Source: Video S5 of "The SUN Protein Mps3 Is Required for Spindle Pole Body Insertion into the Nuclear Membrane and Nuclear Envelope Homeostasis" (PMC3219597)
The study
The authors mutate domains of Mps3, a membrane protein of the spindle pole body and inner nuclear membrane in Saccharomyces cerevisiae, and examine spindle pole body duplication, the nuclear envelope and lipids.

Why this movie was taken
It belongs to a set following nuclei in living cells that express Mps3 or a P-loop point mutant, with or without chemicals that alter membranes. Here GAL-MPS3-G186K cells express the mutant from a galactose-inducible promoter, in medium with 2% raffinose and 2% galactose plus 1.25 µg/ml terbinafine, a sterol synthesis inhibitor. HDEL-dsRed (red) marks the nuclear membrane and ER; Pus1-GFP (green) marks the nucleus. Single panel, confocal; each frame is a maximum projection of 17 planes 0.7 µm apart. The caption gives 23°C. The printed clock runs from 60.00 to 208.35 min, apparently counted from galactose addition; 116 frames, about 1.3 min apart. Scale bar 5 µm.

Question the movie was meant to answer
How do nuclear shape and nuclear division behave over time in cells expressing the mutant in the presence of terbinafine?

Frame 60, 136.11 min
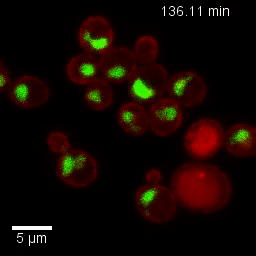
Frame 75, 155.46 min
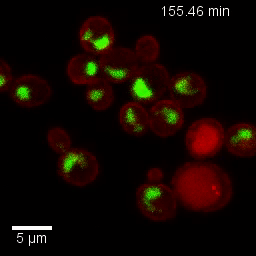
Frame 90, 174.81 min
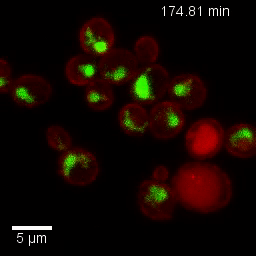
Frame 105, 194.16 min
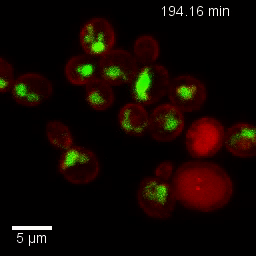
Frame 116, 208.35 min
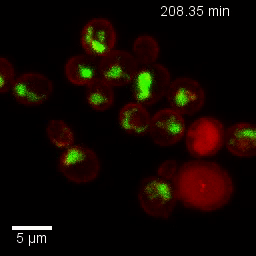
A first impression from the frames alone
Thread-like nuclear signal enters the bud, then scatters while the mother nucleus loses its second lobe. Seen: faint Pus1-GFP appears at the neck from about 131 min, forms a strand in the bud at about 160-175 min, and later becomes scattered specks mixed with HDEL-dsRed. Over about 183-202 min the mother's two-lobed nucleus gathers into one mass at the neck. Inference: surplus envelope may be drawn from the mother's lobe through the neck. Alternatively the thin extension may break into small nuclear fragments in the bud. The matching timing is unexplained. Entry of envelope without the main mass would separate membrane inheritance from nuclear segregation. The notes report a similar strand in the wild-type companion, so the strand itself may not be mutant-specific.

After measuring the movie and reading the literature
Thin nuclear arm enters bud, then curves there
In one yeast cell whose nucleus does not divide, a very thin arm of nuclear signal slowly grows into the bud and ends as a faint C-shaped curve while the bulk of the nucleus stays behind; one similar cell making normal Mps3 without the drug does much the same.

The decisive tests, bleaching and markers for DNA, nucleolus, spindle and vacuole, cannot be run on this movie. What follows rests on one cell here and one similar cell in Video S1.

In the isolated budded cell the nucleus does not divide, yet something nuclear enters the bud. Faint Pus1-GFP appears at the neck at about frame 54, extends as a thread, and levels off from about frame 86 at roughly 130 times the earlier, black-clipped bud background. It is not dsRed leakage: bright red-only cells have essentially no green. Two other buds have none either, so this is 1 of 3 buds measured.

The claim that the thread scatters is only partly right. Single late frames show about six patches. Averaging frames 99-116 gives a C-shaped curve in two pieces, with odd and even frames agreeing at r = 0.97. Freely moving specks would not give that. Fixed fragments might, and the average encloses no hole at the threshold used, so neither an unbroken arm nor a closed ring is proven.

The claim that the bud gains as the mother's lobe is lost is not supported. The lobe was largest after most of the bud signal had arrived, and shrank while the bud was flat; correlation over frames 71-116 is 0.02. Two measurements lean the other way. Lobe signal dipped from 3245 to 1815 during the first bud rise before recovering, and the mother lost about 5,900 units that bleaching does not explain. That loss is about five times the bud's gain, but clipped projections forbid a balance.

In Video S1, with wild-type Mps3 and no terbinafine, one nucleus sends a thin arm into its neighbour, inferred to be its bud, from about frame 46. The arm becomes a hook, then a loop or mesh; a compact bright spot is in it at frame 111. In that one cell, then, a similar arm forms without the point mutant or the drug. S2 and S4 show neck-crossing nuclei with a brighter mass entering; frequencies were not counted.

The best reading is a thin extension of an undivided nucleus that crosses the neck and bends in the bud, perhaps round the vacuole. Mitotic delay, continuity and the vacuole are inferred. The nearest work shows neck-crossing nuclear or rDNA bars and hooks that wrap vacuoles in other mid-mitotic arrests (PMC9375157; review PMC10298490). The envelope also spans the neck after Cdc20 depletion (PMC5365125). The source paper mentions 'extensions' in this movie but not this cell or thread; Figure 5B shows none in a bud under terbinafine.

This is a modest new case of a known behaviour. Whether the arm holds rDNA, a spindle or no chromatin is untested.

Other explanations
1. Envelope or nuclear content drawn from the mother's lobe. About 0.1. For: lobe signal dips while the bud first rises (f51-75), and the mother loses about 5,900 units not explained by bleaching. Against: the lobe recovers by f86-95, the bud is flat while the lobe finally shrinks, correlation 0.02, and the mother's loss is about five times the bud's gain of about 1,150. Clipped maximum projections forbid a mass balance.
2. The arm breaks into fragments. About 0.2. For: about 6 patches per late frame, a gap in the average (75 and 24 px), falling frame-to-frame correlation. Against: positions persist (odd/even 0.97) and the control arm is resolved as a hook. Fragments fixed in place would also pass this test. Not separable without bleaching or raw stacks.
3. Pus1-GFP in bud ER or cytoplasm. About 0.05. For: late HDEL brightening at the bud base. Against: the signal is filamentous and starts at the neck.
4. Bleed-through or autofluorescence. Below 0.01.
5. Slow or failed anaphase with a spindle in the arm. About 0.1; untestable without tubulin. Against: over an hour passes and no mass follows in this cell.
These are not all mutually exclusive.

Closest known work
PMC9375157 (opened in passages) is nearest: in mid-M arrests with microtubules, a bar or hook crosses the neck and bends to wrap vacuoles in the second body. Same: neck crossing and hook. Different: rDNA and chromatin markers, and Cdc16, Mad2-Mad3 or Cin8/Kip1 manipulations. Left as new: only a very thin Pus1-GFP arm under Mps3 overproduction, 2 cells.
PMC10298490 (opened): review of the same; excess envelope makes bilobes, toroids and projections.
PMC5365125 (opened): after Cdc20 depletion the envelope spans the neck while chromatin shuttles. Different: repeated large transits, not seen here.
PMC2222239 (opened): Esc1 'escapades' exclude chromatin and stay in the mother. Different: here the arm enters the bud.
PMC12090705 (opened): excess envelope in anaphase; no matching arm in the passages read.

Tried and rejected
Bleed-through (none). Repeated frames (none). Bleaching as the cause of the mother's decline (rejected; field total rises). Lobe-to-bud transfer (correlation 0.02 at f71-116; an earlier opposite-direction stretch at f51-75 is reported above). Freely scattering specks (positions persist). A closed ring (no enclosed hole at the threshold used). The first segmentation sometimes merged mother and bud (bud area 28-113 px in several frames) and was replaced by registered masks. The lobe measure is noisy.

